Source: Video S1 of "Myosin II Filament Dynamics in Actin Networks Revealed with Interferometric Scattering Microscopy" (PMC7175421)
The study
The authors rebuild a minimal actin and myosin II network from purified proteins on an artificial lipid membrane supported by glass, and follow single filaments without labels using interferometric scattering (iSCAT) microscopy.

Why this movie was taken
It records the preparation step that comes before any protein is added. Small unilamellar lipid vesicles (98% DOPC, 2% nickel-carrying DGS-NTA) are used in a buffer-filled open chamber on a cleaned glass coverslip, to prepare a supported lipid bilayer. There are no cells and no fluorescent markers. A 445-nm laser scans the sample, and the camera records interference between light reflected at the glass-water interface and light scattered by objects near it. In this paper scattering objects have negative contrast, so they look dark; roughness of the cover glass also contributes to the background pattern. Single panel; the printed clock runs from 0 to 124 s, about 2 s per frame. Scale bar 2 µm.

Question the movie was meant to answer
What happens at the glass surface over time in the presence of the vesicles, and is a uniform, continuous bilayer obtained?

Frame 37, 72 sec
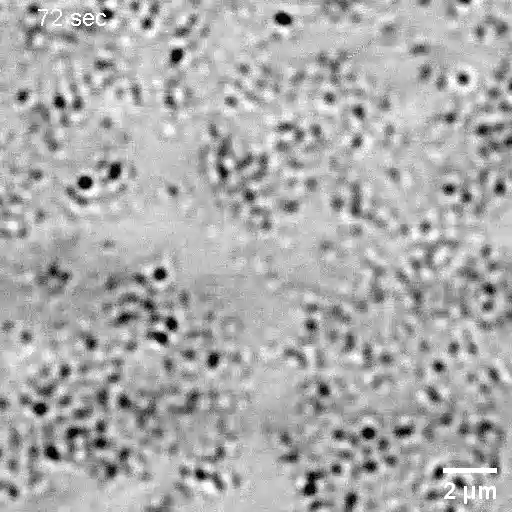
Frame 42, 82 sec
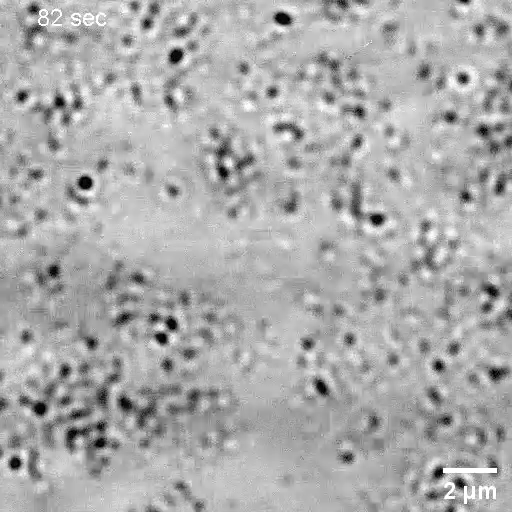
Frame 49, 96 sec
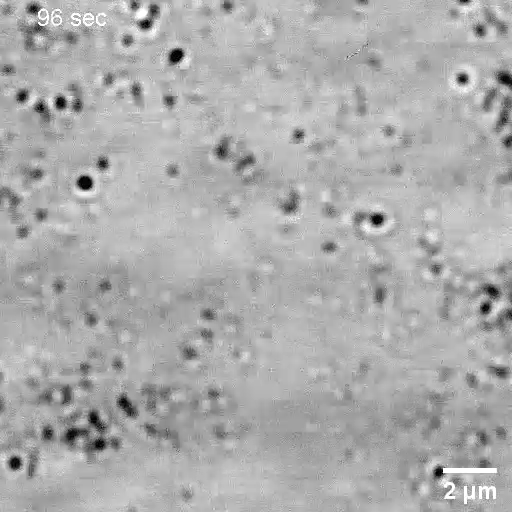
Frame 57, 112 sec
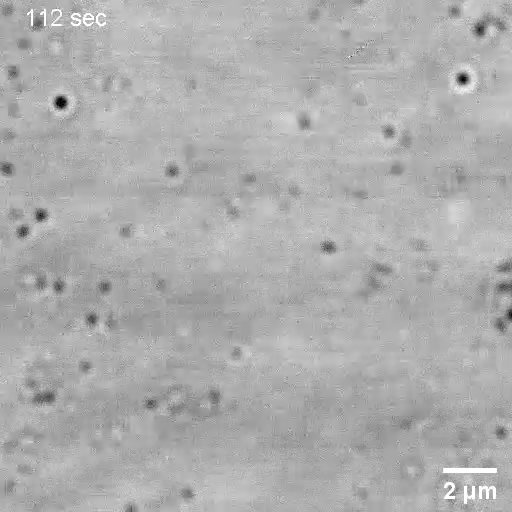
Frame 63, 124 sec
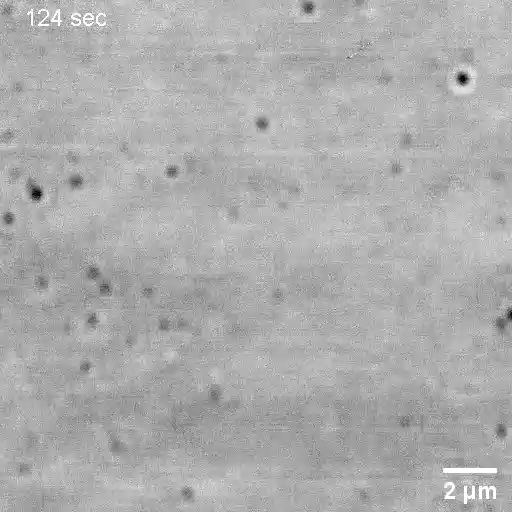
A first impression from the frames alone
A weak 'fixed' spot is two objects in succession: a newcomer pins about 0.7 µm from the old one in smooth membrane, and the old one vanishes. Seen: one weak spot holds its site from about 62 to 84 s. At 88 s there are two spots about 0.7 µm apart. By 92 s only the second remains, and it stays at that site with similar weak contrast to 124 s. The notes read weak, fixed, late spots as probable glass roughness and say that almost no newcomer sticks late. This spot breaks both rules: it appears in an area already smooth and stays for over 30 s. Inference: it may be a small vesicle or lipid remnant caught at a residual pore or membrane defect, or one remnant hopping between two pinning sites. If hopping, frame 45 must show a brief coexistence of two objects or image blending. Weak static spots could then mark holes in the bilayer, which bears directly on the continuity question.

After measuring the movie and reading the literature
A late arrival sticks in a smooth membrane
While an artificial membrane forms on glass, one small particle lands in an area that has already turned smooth and stays fixed for at least 38 seconds, and a separate larger particle 0.75 micrometres away disappears about four seconds after it arrives; both are most likely leftover lipid vesicles.

The tests that would decide the cause of pinning, a bare-glass reference and a probe for exposed glass, cannot be run here, and the shuffle test for a link between arrival and loss found none (p = 0.13). What follows is one event in one movie.

The first reader's central claim holds. In the left of the field, where vesicle texture had collapsed to a smooth background by about 64 s (local sd from 43 to about 11), a dark spot A persists to 88 s. A second spot B appears 0.75 um away at 86 s, one frame earlier than noted. Both are at full depth at 86 and 88 s. A is gone at 90 s; B stays to the end at 124 s with steady depth.

Two corrections matter. A's site darkens abruptly at 18 s, as expected of a landing vesicle, so A sat there about 70 s. And B is only 0.58 as deep as A. Coexistence plus unequal depth rules out one particle hopping between two traps; A does not dim when B appears, so a fragment is unlikely.

B is not glass roughness. Its site is at background through frames 28-43 and steps up within one frame, while reference spots stay constant. B moves barely more than a strong fixed spot (8-9 nm against about 6 nm). A's loss falls on a noisier frame, probably a codec key frame, but no excess of change occurs there and A never returns.

The simplest account is ordinary bilayer formation: an old adsorbed vesicle ruptures or leaves, and a smaller late vesicle or remnant sticks. That they are lipid is inference. Of 162 late appearances in smooth areas, 10 last three frames or more and 3 last to the end. B and (91,320) pass all eight threshold settings, but (91,320) held weaker dark spots earlier, so B is the clearest case. 'Almost no newcomer sticks late' is roughly right, with exceptions.

The pore idea stays open and weak. B's site had a one-frame dark event at 52 s, when the area was still crowded; 4.4-4.9% of random sites show one. Nothing separates a hole from a sticky patch or from adhesion on top.

The paper uses this movie only to show vesicles fusing to a uniform layer, and mentions static impurities elsewhere. Trapped, adsorbed or partly fused vesicles on complete bilayers are known from AFM (PMC3588056). This is a well-timed example of a known kind.

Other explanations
1. One particle hopping from A to B: excluded for a single compact object by coexistence at full depth and by B's 0.58 depth. Under 2%. A fragment of A pinning at B: A does not dim (107 before, 126 and 121 after). About 3%.
2. Glass roughness: B's site is at background in frames 28-43 and steps up in one frame; it shows no dark spot in frames 1-3. The movie has no certified bare-glass image. About 2%.
3. Compression: frame 46 has more fine-grain noise (12.5 against 8.6 and 6.8 in its neighbours), as do frames 16, 31 and 61, consistent with periodic key frames, and A's loss coincides with it. There is no excess of pixels with large change there (1.3%) and A stays absent for 18 frames. A one-frame timing error is possible; an invented event about 2%.
4. Pinning at a residual pore or other sticky site (a sub-case of the cause of pinning, not an alternative to a particle): about 15-20%. For: a one-frame dark event 2.2 px from B at 52 s; 4.4-4.9% of 4,000 random sites smooth at frame 43 show one in the windows tested. Against: that is one site chosen afterwards, in crowded texture, and frames 28-43 show no landing.
5. B triggers A's loss: 4 arrival-loss pairs within 27 px and 2 frames against 2.1 after shuffling, p = 0.13 (10 arrivals, 224 losses). Not supported, low power.
6. Non-lipid impurity: about 10%; the authors mention 'small impurities in the SLB'.

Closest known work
PMC3588056 (passages opened), the nearest: AFM of DOPC and DPPC bilayers on mica; protrusions on complete bilayers read as trapped, adsorbed or partly fused vesicles, some not removed by washing, with the exact form hard to tell. Same: vesicles left on or in a complete bilayer. Differs: mica, AFM. What is left as new is only the timing: one arrival caught about 20 s after the patch turned smooth, label-free.
PMC11869362 (passages opened): fluorescence of vesicle adsorption, collapse and SLB fronts on silica; defect densities of 4-12%. Same process; no late pinned newcomer in the passages read.
PMC5521307 (passages opened): unruptured vesicles named as bilayer defects that can slow lipids. Same class of defect, no single-particle landing.
PMC8490154 (passages opened): iSCAT on SLBs; unfused vesicles washed away, static features removed by running median. Same optics; formation not analysed in the passages read.
PMC1302412 was tried but is not in the open collection; its content is not used. iSCAT work on bilayer formation outside the open collection could not be checked.

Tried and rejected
Hopping (coexistence and unequal depth). Glass feature at B. Display rescaling (reference spots steady). Key-frame artefact (noise is higher at frame 46, a check, but no excess change). Arrival-triggered loss (p 0.10, 0.11, 0.13 and 0.37 over four windows).
Measurements against my first reading: B's site was not always blank (frame 27). (91,320) is not a clean new site: depth 48-66 in frames 1-8 and 17-41 in frames 28-41. (40,284) was occupied before a short gap. (126,40) held a newcomer for frames 42-53 and was then empty.
Census sensitivity: over eight threshold settings the share lasting 3 frames or more is 4-12% (5 of 122 to 6 of 51); B and (91,320) persist to the end in all eight. One-frame appearances mix touches with noise. An earlier loose detector counted uncovered texture as births and was dropped.

